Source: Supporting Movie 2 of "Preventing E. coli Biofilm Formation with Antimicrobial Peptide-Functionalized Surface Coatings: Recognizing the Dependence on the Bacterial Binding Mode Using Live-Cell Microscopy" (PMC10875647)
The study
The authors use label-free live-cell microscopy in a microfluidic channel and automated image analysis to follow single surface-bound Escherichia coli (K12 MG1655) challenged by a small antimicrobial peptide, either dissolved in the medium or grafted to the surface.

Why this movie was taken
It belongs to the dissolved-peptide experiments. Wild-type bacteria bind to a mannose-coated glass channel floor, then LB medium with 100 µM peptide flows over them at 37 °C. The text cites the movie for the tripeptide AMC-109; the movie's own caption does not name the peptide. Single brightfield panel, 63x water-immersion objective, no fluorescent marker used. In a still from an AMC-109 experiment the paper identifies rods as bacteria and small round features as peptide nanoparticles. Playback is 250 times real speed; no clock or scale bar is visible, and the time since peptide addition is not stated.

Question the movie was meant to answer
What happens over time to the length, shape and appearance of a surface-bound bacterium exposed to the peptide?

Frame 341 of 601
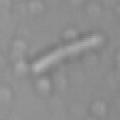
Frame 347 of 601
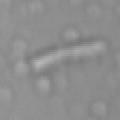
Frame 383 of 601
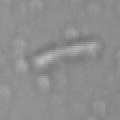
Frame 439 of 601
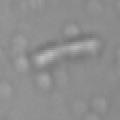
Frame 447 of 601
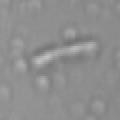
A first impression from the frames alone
A growing rod abruptly shortens by about a seventh, then never regrows. Seen: after about 340 frames of elongation to roughly 1.85 times its starting length, the bacterium retracts by about 14 percent within a few tens of frames while the surrounding particles keep their spacing. No regrowth follows through frame 601. Known: a turgid E. coli wall is stretched and recoils when turgor falls, and the peptide LL-37 can shrink cells. Inference: an abrupt, threshold-like envelope failure drains turgor after a long tolerated exposure. The shortening is at or above what turgor loss alone is expected to give, so a change in wall or outer-membrane mechanics may contribute. Arrest by contraction, without swelling or bursting, is the main event of the movie.

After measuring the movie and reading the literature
Peptide-treated bacterium stops growing and shrinks
One bacterium that had nearly doubled in length under an antimicrobial peptide shortened by about a seventh within roughly ten minutes and did not grow again; the authors report this themselves, but the movie also shows a brief, unmentioned re-expansion partway through.

The cause could not be tested: the movie has no dye, focal stack, osmotic test or long untreated control, and it shows one cell. What follows is therefore a description of 1 of 1 cell, plus inference.

The first reader saw a rod that grows, abruptly shortens and never regrows. That is correct. Along its midline the cell goes from about 40 to 74 px by frame 343, then settles near 63.7 px by about frame 400, a loss of 13-16% depending on the reference trend. No comparable lasting fall occurs elsewhere in the movie, although a small 3% dip appears and recovers near frame 117. Particle spacing is constant. Two particles touching the rod's halo do change with its length, so I calibrated focus on two others: focus explains at most 0.4 px of a 10.6 px loss.

The description needs one correction. The contraction is not one smooth recoil. The cell loses 7-8% between frames 343 and 351 while pivoting, holds, then between frames 361 and 365 both ends move out by nearly 3 px at constant angle, restoring its length, before the final fall. Inner bright features move out too. The rise is three times the largest found elsewhere. Against it: it rests on two decoded frames, overall sharpness dips there, and my edge-blur test failed, so motion within the averaging window remains possible.

The simplest explanation is turgor loss as the peptide breaches the envelope. Seen are contraction, brightening and arrest; turgor and breach are inferred. A lifted pole may contribute to the first step. Wall stiffening cannot be separated. The argument that the size exceeds plain turgor loss has no support here.

The source paper already reports the event: AMC-109 shrinks cells partly through 'an actual, abrupt cell shrinkage taking place as bacteria die', citing this movie, captioned 'Shrinking bacterium'. Figure 3 plots negative growth rates and falling lengths; Figure S4 shows negative rates for the related peptide. None of the five other movies has dissolved peptide; none of their cells shrinks in two minutes.

Similar staged shrinkage is published for LL-37, and abrupt shrinkage at growth arrest for a class of peptides. Shrinkage followed by recovery is described for a synthetic copolymer. What remains is a measured size and a possible transient recovery in one cell: a modest lead, not a new finding.

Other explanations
1. One pole lifting off the glass: about 10% for the whole event, about 25% as contributor to step 1. For: pivot at step 1. Against: 14% needs about a 30-degree tilt, which should blur an end; both ends look sharp and the short state is stable for about 200 frames; the rebound is symmetric at constant angle. No focal stack, so not excluded.
2. Focus change: under 5%. Calibrated shift at most 0.43 px. Against this dismissal: B and D correlate with length and sharpness dips; but they sit beside the rod and its halo, and C, far away, does not correlate.
3. Peptidoglycan stiffening, the LL-37 group's account (PMC6338858), or outer-membrane mechanics: contributor, about 25%; inseparable here.
4. Plasmolysis inside an unmoved envelope: about 15%. Rod and dark halo move in together, against it; but the halo follows the refractive edge, so this is not decisive.
5. Asymmetric division, also named by the authors: under 5%; no separated small cell seen in frames 343-401.

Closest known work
Nearest: PMC10875647 (source, opened): same event, same movie, named and cited; left over: the size and the rebound.
PMC5509375 (opened at passages): LL-37 on E. coli; length shrinks around outer- and again at inner-membrane permeabilization, ascribed to osmolyte loss. Same: staged shrinkage with growth halt. Differs: peptide, dyes, faster onset; no rebound in passages read.
PMC6338858 (opened at passages): LL-37; gradual shrinkage ascribed to peptidoglycan stiffening; growth never recovers.
PMC13420454 (preprint, opened at passages): 18 peptides and peptidomimetics; abrupt shrinkage marks growth arrest for class I. No AMC-109 in passages read.
PMC8880245 (opened at passages): nearest to the rebound; it summarizes a nylon-3 copolymer after which length shrinks, recovers until the inner membrane is permeabilized, and re-sealing after melittin. The primary papers were not opened (melittin searched, not found).
PMC10328936 (opened at passages): AMC-109 on S. aureus lipid membranes; no E. coli shrinkage in passages read.

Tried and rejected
Zoom or drift (particle spacing constant). Stage jump (frames 45-49 only). Threshold artefact (four length measures fall). Bending artefact (arc length used). Focus (calibrated, at most 0.43 px). My earlier statement that particle heights do not follow length was too strong: B and D do. Edge-blur test failed, so motion blur within the 10 s average is not formally excluded for the rebound. Width change: not measurable, near the optical limit. Peptide identity: growth about 0.033 µm/min (assuming 3.45 µm camera pixels, 63x, 10 s/frame) is nearer the AMC-25-04 median than the AMC-109 median, but one cell cannot decide.

